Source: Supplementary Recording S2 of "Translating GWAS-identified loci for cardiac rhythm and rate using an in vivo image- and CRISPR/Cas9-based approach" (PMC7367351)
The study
The authors use CRISPR/Cas9 to target nine zebrafish orthologues of six human candidate genes for heart rate variability together, in-cross the mosaic founders, and film the beating atrium of live, intact F1 embryos at 2 and 5 days post-fertilization, to test whether the genes affect heart rhythm and rate.

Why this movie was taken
It is one of a few example recordings used to illustrate how atrial activity was annotated in the screen. Embryos carry Tg(acta2:GFP), which labels smooth muscle cells (green) and is used to visualize the heart. Each embryo was briefly exposed to tricaine, oriented dorsally by an automated positioning system and filmed with a 40x objective on a fluorescence microscope. Screen recordings lasted 30 s at 152 frames/s; the timing of this file, which contains many repeated frames, is not confirmed. Single panel, no scale bar or clock. The embryo's age and genotype are not given.

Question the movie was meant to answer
How does the atrium look and move over the recording, and what is the pattern of its contractions?

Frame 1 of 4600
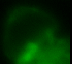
The system is the two-chambered heart of a living zebrafish embryo, whose thin-walled atrium collects venous blood and pushes it through the atrioventricular canal into the thicker ventricle. In zebrafish, pacemaker cells at the venous pole of the atrium depolarise spontaneously (PMC7914448). The impulse spreads through gap junctions between atrial cardiomyocytes, calcium enters and is released inside them, and the wall shortens before relaxing and refilling. Autonomic input and ion-channel activity set the interval between beats, so mutating candidate heart-rate genes could change the rate, make the intervals uneven or cause pauses. The recording probes this through wall motion, and so reads electrical rhythm only indirectly.

In this frame, the atrium is probably the large rounded chamber, its faint acta2:GFP-positive rim enclosing a darker, apparently blood-filled lumen. Although acta2 is a smooth muscle gene, a published acta2:EGFP line also labels the heart muscle of both atrium and ventricle (PMC3940907), so the rim is probably atrial cardiomyocytes. Its broad outline suggests that the wall is relaxed and the chamber is in diastole, but one frame cannot say how far filling has gone. The much brighter elongated tissue along one side could be thicker or edge-on heart wall near the junction with the ventricle, or the smooth muscle of the outflow tract, which carries the reporter in older embryos; out-of-focus fluorescence prevents a firm choice. A single frame says nothing yet about rhythm, and tricaine can weaken wall motion before it slows the heart (PMC2291041).

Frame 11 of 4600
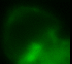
The atrium is filling slowly rather than squeezing. The lumen enclosed by its acta2:GFP-positive rim widens a little as the wall facing the bright tissue moves outward, while the opposite wall stays almost in place. That one-sided expansion argues against simple drift of the whole embryo.

The bright elongated tissue and the fainter arm beside it move away from the stationary wall together, which suggests both are attached to the beating heart. The step is small and falls in the first half of the interval, as if filling were slow at this stage, though repeated frames could distort that timing. The relaxed atrial wall is probably yielding to venous inflow. The diffuse tissue beyond the bright structure, possibly the ventricle, brightens at the same time, as it would if its muscle were shortening and packing more label together. Ventricular contraction could then be pulling on the atrioventricular junction, but the ventricle has no resolved outline, so this remains a guess. No complete beat has been seen yet.

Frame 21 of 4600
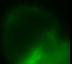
The atrium is still in diastole and enlarging. Its relaxed wall is yielding to incoming blood, and the dark lumen extends further toward the bright acta2:GFP-positive tissue as that tissue retreats again. The fainter arm beside it shifts the same way, but less. The opposite rim holds its place or edges slightly outward, and grows fainter as the wall is stretched, so the chamber is widening rather than the embryo drifting.

The retreat is clearly larger than in the previous interval, so filling is not simply tailing off. It is complete early in the interval and then holds, as before; the hold is more likely due to repeated frames, so the filling speed cannot be read from it.

The larger movement on the bright side could come from a ventricle in systole drawing the atrioventricular junction away, as known in other hearts. However, the diffuse tissue beyond it has stopped brightening and dims slightly, so a late push of venous blood into the atrium is an equally good guess. No atrial contraction has been seen yet, so the rhythm remains unknown.

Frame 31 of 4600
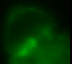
The atrium has now contracted, its first visible beat, and is already relaxing and refilling. At its smallest, the lumen shrinks to a fraction of its filled size, while the acta2:GFP-positive rim becomes brighter and thicker, as expected when shortening cardiomyocytes pack more label into less wall. The bright tissue and the arm beside it are drawn toward the far wall, which moves much less. By the current frame the lumen has widened again and the rim has thinned, but the chamber is still smaller than before the beat.

The diffuse tissue beyond the bright structure, possibly the ventricle, spreads toward the atrium and dims as the atrium empties. This fits it filling with ejected blood, though no valve or flow is visible.

The squeeze completes within two frames, about 13 ms at 152 frames/s, implausibly fast for a zebrafish atrium. The file has probably dropped and repeated frames, so it cannot give contraction speed. One beat does not establish rhythm.

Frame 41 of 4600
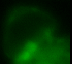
The atrium continues in diastole, refilling after its first beat with no second contraction. The lumen widens as the bright tissue and the fainter arm beside it retreat from the far wall, which barely moves. The free rim on the arm's side also bows outward. The acta2:GFP-positive rim grows fainter and thinner, as expected when relaxed cardiomyocytes are stretched and their label is spread over more wall.

The diffuse tissue beyond the bright structure now does the reverse of what it did during the atrial beat: it brightens, and its edge pulls back from the atrium. If this is the ventricle, it is probably contracting and drawing the atrioventricular junction with it while blood enters the atrium from the veins. That alternation strengthens the case for atrioventricular coupling, although focus changes could contribute to the brightening and no flow is visible. With only one completed atrial squeeze, there is still no beat-to-beat interval to judge.

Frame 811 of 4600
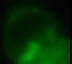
The atrium has beaten steadily since the first beat, with a full squeeze and refill each time, and is again partway through diastole. In the latest cycle it fills as the bright acta2:GFP-positive tissue retreats from the far wall. It then contracts: the lumen shrinks, the rim thickens and brightens, and the bright tissue and fainter arm are pulled inward before moving back out. The squeeze takes up less of the cycle than refilling, as expected for nearly synchronous shortening followed by slower venous filling.

Nineteen squeezes fall between the previous frame and this one, about 40 frames apart, and none is missing or extra. That is nominally 227 beats per minute at 152 frames/s, quickening slightly over the stretch. The pacemaker is therefore firing steadily and each impulse is reaching the atrial muscle, although the unconfirmed timing leaves the absolute rate uncertain. Rates of 135-230 have been reported in zebrafish at 5 days (PMC2291041), so the value is plausible but high.

The lumen and rim return to much the same form as in the first frame, so there is no sign of progressive dilation or weakening. The diffuse tissue, possibly the ventricle, dims during every squeeze and brightens during refilling. This one-to-one alternation strengthens the case for atrioventricular coupling.

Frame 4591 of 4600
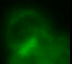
The atrium is contracting again near the end of the recording, and the current frame catches it late in the squeeze. About a hundred contractions separate it from the previous frame, evenly spaced at about 38 frames with no pause or dropped beat. The beat is slightly faster than at the start, nominally about 244 per minute against 226, perhaps as tricaine wears off, the embryo warms or autonomic drive rises. The lumen still refills and shrinks by about as much as before, so the muscle shows no obvious loss of excursion.

Twice in between, around frames 970-1030 and 3310-3360, the whole heart slides sideways by up to nearly a fifth of the field and returns. The atrium, bright tissue and diffuse tissue move together while the squeezes keep arriving on time, so this is probably a body movement, such as a twitch under light anaesthesia, or a shift of the embryo in its holder.

The wall does not move all at once. The far rim brightens and draws in, and the fainter arm shifts inward, while the bright tissue is still retracted; that tissue swings inward only afterwards. The same order recurs in many beats, which qualifies my "nearly synchronous" description. An impulse travelling toward the atrioventricular junction could cause the lag, as could lingering ventricular traction. The diffuse, possibly ventricular tissue dims as each squeeze begins, so the alternation is kept throughout.

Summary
The atrium works as a thin muscular pump. In zebrafish, pacemaker cells at its venous pole fire spontaneously, the impulse spreads between cardiomyocytes through gap junctions, and the calcium that follows shortens the wall before it relaxes and refills. Here, atrial filling dominates frames 1-21 (0-0.13 s at the nominal 152 frames/s), as the lumen widens mainly by retreat of the bright acta2:GFP-positive tissue. The first squeeze falls between frames 21 and 25 (about 0.15 s). It shrinks the lumen and brightens the rim, and refilling follows. About 120 such squeezes follow one another to the end of the recording (30 s) with no loss of excursion. Averaged over them, the squeeze takes about a fifth of the cycle, nominally 50 ms. Refilling is quick at first, then slow, with a last widening just before the next squeeze. The diffuse tissue, possibly the ventricle, dims with every squeeze and brightens during refilling, as expected for one-to-one coupling.

Twice, near frames 970-1030 (6.4-6.8 s) and 3310-3360 (21.8-22.1 s), the whole heart slides sideways and returns, without upsetting the beat.

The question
The movie answers it largely. The atrium is a rounded, thin-rimmed chamber that squeezes and refills in a regular rhythm. Intervals average 38 frames and scatter by about 1.5 frames, including a slow quickening, close to the limit of the timing; no pause, standstill or dropped beat is present. A second recording from the same study does contain an atrial standstill lasting nearly half of it, so such an event would have been seen here. The mean rate is nominally 238 beats per minute, rising from about 226 to 244. The file's length matches a 30 s recording, which supports this average, but repeated frames limit timing within a single beat. Unknown age and genotype prevent any conclusion about gene effects.

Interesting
1. The rhythm survives two displacements of the whole heart. The atrium, bright tissue and diffuse tissue move together by up to nearly a fifth of the field, and the squeezes stay on schedule, so the uneven stripes in the kymograph there reflect motion rather than arrhythmia. Confidence is high that the heart moved, low about why: a body twitch under light tricaine or a shift in the holder are both possible. A wider view including trunk muscle would decide.

2. The far rim brightens and the arm-side wall draws in before the bright tissue moves, by a small fraction of the cycle. Every clear mid-squeeze frame shows this order. It could reflect conduction toward the atrioventricular junction, or a late release of ventricular pull. Confidence is high in the order, low in the cause. Optical mapping of calcium or voltage would test it.

3. The bright tissue moves with every beat and carries far more reporter signal than the atrial rim. It could be atrioventricular or ventricular muscle, simply thicker or edge-on wall, or outflow-tract smooth muscle, since acta2:EGFP labels both chambers and, by 78 hours, the bulbus arteriosus (PMC3940907). Confidence is high that it is mechanically coupled to the heart, low about its identity. Confocal imaging with a cardiomyocyte marker and chamber-specific labels would decide.

4. The heart speeds up by about 8% over the recording. Recovery from tricaine, warming or rising autonomic drive could each do this. Confidence is high in the trend if the frame timing is constant, low in the cause. A longer recording with temperature control and without anaesthetic would separate these.

